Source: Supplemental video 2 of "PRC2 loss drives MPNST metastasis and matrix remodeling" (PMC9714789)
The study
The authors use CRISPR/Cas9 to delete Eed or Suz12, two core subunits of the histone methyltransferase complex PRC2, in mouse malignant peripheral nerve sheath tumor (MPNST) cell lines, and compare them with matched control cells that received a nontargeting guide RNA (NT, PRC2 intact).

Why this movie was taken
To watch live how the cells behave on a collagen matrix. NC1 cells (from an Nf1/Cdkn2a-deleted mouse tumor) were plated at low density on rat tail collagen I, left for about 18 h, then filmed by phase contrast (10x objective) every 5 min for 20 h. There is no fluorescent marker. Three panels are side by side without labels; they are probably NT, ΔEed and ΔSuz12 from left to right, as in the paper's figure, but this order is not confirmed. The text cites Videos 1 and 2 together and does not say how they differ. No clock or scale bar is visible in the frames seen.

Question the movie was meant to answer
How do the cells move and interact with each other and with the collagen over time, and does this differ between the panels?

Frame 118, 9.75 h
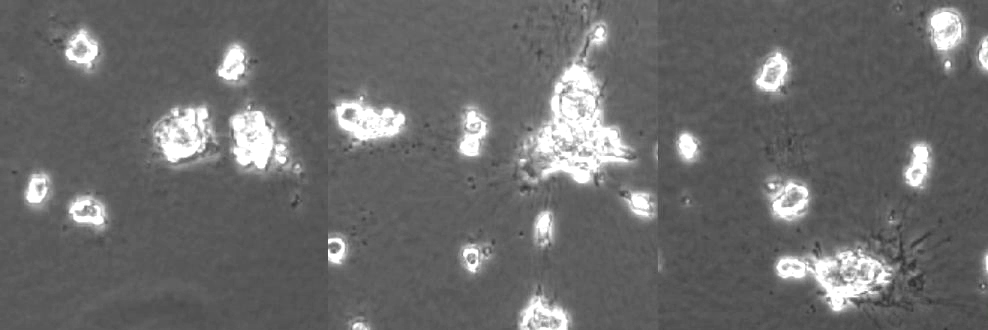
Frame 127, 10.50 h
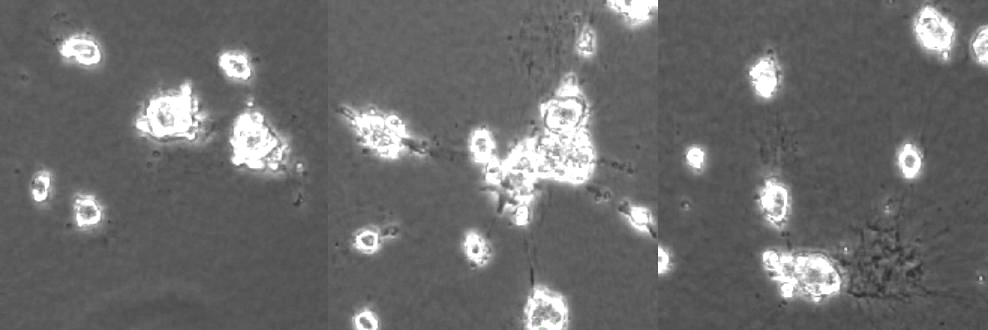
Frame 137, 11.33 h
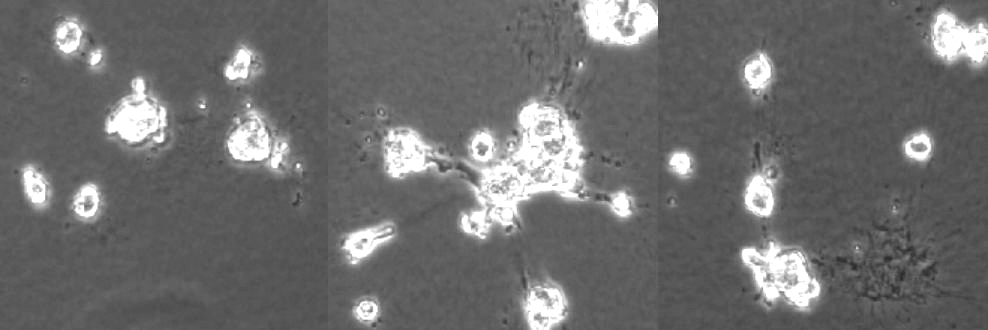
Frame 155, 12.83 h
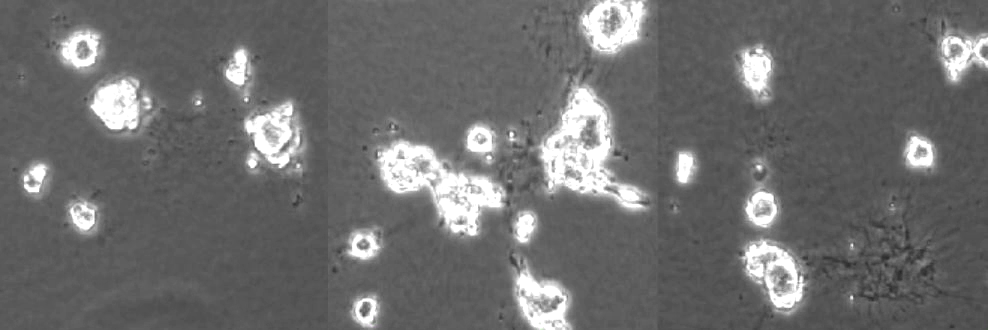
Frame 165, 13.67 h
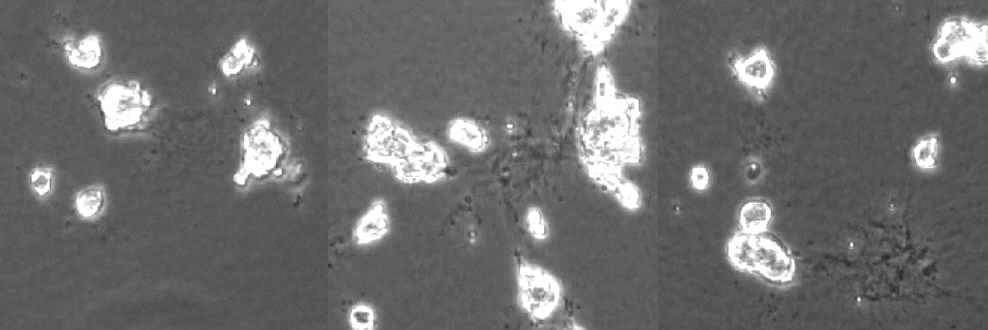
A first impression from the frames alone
A dense strand field outlasts its makers by more than 9 h and is not repopulated. Seen: the aggregate draws off from about 9.1 h and bares dark, crossing strands. Straight radial lines look more tangled by about 10.5-11.3 h, and then the pattern stays recognizable to 20 h with no cell on it. The aggregate regrips it once, from about 12.2 h, then withdraws, and the nearby single never enters. Known: loaded collagen can deform plastically. Inference: a partly elastic, mostly permanent scar in the matrix that does not recapture cells, which is unexpected if aligned or densified collagen always attracts them. Retraction fibers or secreted matrix could contribute.

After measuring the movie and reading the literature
Tumor cell clump leaves lasting matrix scar
One clump of tumor cells moved away and left a web of dark strands that was still there about nine hours later, but its staying empty means little, because most equally large empty areas also stayed empty and other vacated spots in the movie were entered again.

The strands cannot be identified in phase contrast, so what they are made of is untested. What can be said is the following.

In the right panel, which Figure 2C labels Suz12-deleted, a large aggregate sits amid radiating dark lines, and at the first frame a straight line joins it to a neighbor. Between about 9.3 and 11 h it slides left and bares a dense web of dark strands. This web, one of one followed that long, is real and lasting: dark density is 0.235 at 11.0 h and 0.204 at 20 h, against under 0.01 in never-occupied matrix. Its pattern changed early. A box taken at frame 126 matches the end poorly (0.28), while patches taken at frame 147 match at 0.65-0.83. Early rearrangement followed by a stable remainder fits partly elastic, mostly plastic collagen. Lasting marks are not general: of three other vacated Suz12 boxes followed at least 4 h, one ended dark and two faded.

Two details of the first reading fail. The outer lines keep the same modest radial order before and after; the tangle is the part that had been hidden under the cells. The 'regrip' is one short protrusion at the edge.

The main claim, that the scar does not recapture cells, is not supported. In the same panel 62% of empty areas of the same shape also stayed empty, and another vacated patch was 58% covered at 16 h. Across Video 2, 25 of 37 vacated boxes were entered again, against 21 of 46 never-occupied ones, without distance matching. At matched distance, old ground was entered about 1.3-4.8 times as often as fresh ground in all three panels (vacated at least 2 h). Part of this may be cells moving back and forth: when only other tracks count, the trend remains but is resolved in 3 of 9 comparisons, and large Suz12 blobs alone show no resolved difference. This speaks against exclusion without proving attraction.

Video 2 is a crop of Video 1, so there is no independent repeat. NT matrix also carries marks, which softens the paper's statement that matrix deformation is absent there.

The paper prints this field in two stills without comment and measures only motility. Lasting collagen bundles after traction are known (also 25), as are footprints that draw cells back; membrane tracks remain a rival. This is a clear single example of a known process.

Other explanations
(1) Membrane left behind (retraction fibers or stable tracks). For: branched, dotted dark network; fibroblast tracks last for days on glass and also occur in collagen. Against: long straight lines reach far beyond the aggregate before it moves. About 22%; may also contribute.
(2) Secreted matrix. For: fibronectin and laminin footprints in MDCK cells. Against: thin deposits would not obviously give coarse strands in 10x phase. About 6%.
(3) The field repels or fails to recapture cells. Against: ground vacated at least 2 h earlier was entered more than never-occupied ground at matched distance in all three panels, e.g. 6-10 px: NT 0.266 v 0.146, Eed 0.343 v 0.206, Suz12 0.287 v 0.155. Paired within cell blobs, vacated at least 4 h: +0.040 [0.007,0.074], +0.080 [0.038,0.122], +0.077 [0.047,0.107]. Weak points: much of this may be cells going back and forth. Counting entry only by a track other than the last occupant, all 9 point estimates still favor old ground, but intervals separate in only 3 of 9 (Suz12 3-10 and 10-16 px, Eed 16-26 px), and track identity can fail at merges. Large blobs: unresolved in Suz12 (+0.048 and +0.038) and in NT at 4 h (+0.123 [-0.021,0.265]). So exclusion is not supported, and attraction is not proven. About 4%.
(4) Focus, drift or display artefact. Against: near-zero density in control matrix of the same frames. Below 2%.

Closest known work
Nearest: PMC5635002 (opened by passages). Traction of breast cancer cells makes collagen bundles that stay after cytochalasin D, and the permanent fraction rises with time. Same: lasting mechanical change of collagen I. Differs: drug release, embedded cell pairs, collagen imaged directly. Left as new here: only one example in mouse MPNST cells where the aggregate left by itself and the mark was followed for about 9 h.
PMC6472805 (opened by passages): irreversible collagen and fibrin accumulation, partly kept after detergent lysis.
PMC8257581 (opened by passages): MDCK footprints draw cells back over visited ground on patterned fibronectin; same direction as the re-entry trend here.
PMC10431708 (opened by passages): stable membrane tracks that cancer cells adhere to; the main rival for strand identity.
PMC4773852 (listing only): spheroids orient collagen radially.
PMC9714789: source, opened.

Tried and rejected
Unregistered correlation with frame 241 was near 0 until the last frames because the field shifts; replaced by tracked templates. Template matching as a general persistence test was rejected: empty NT matrix matches as well as vacated matrix (0.63 v 0.55). Radial-to-tangled conversion was rejected. Exclusion by old matrix was tested with distance-matched, within-blob, other-track and same-shape tests and not supported. Box re-entry counts are not distance-matched and in Eed (11/17 v 7/12) and Suz12 (7/13 v 7/15) do not clearly differ. Pixels are correlated; intervals resample tiles or blobs within one field of view per genotype, so no genotype comparison is claimed. Distances stay in pixels because the Figure 2C bar label (100 um) and caption (200 um) differ.

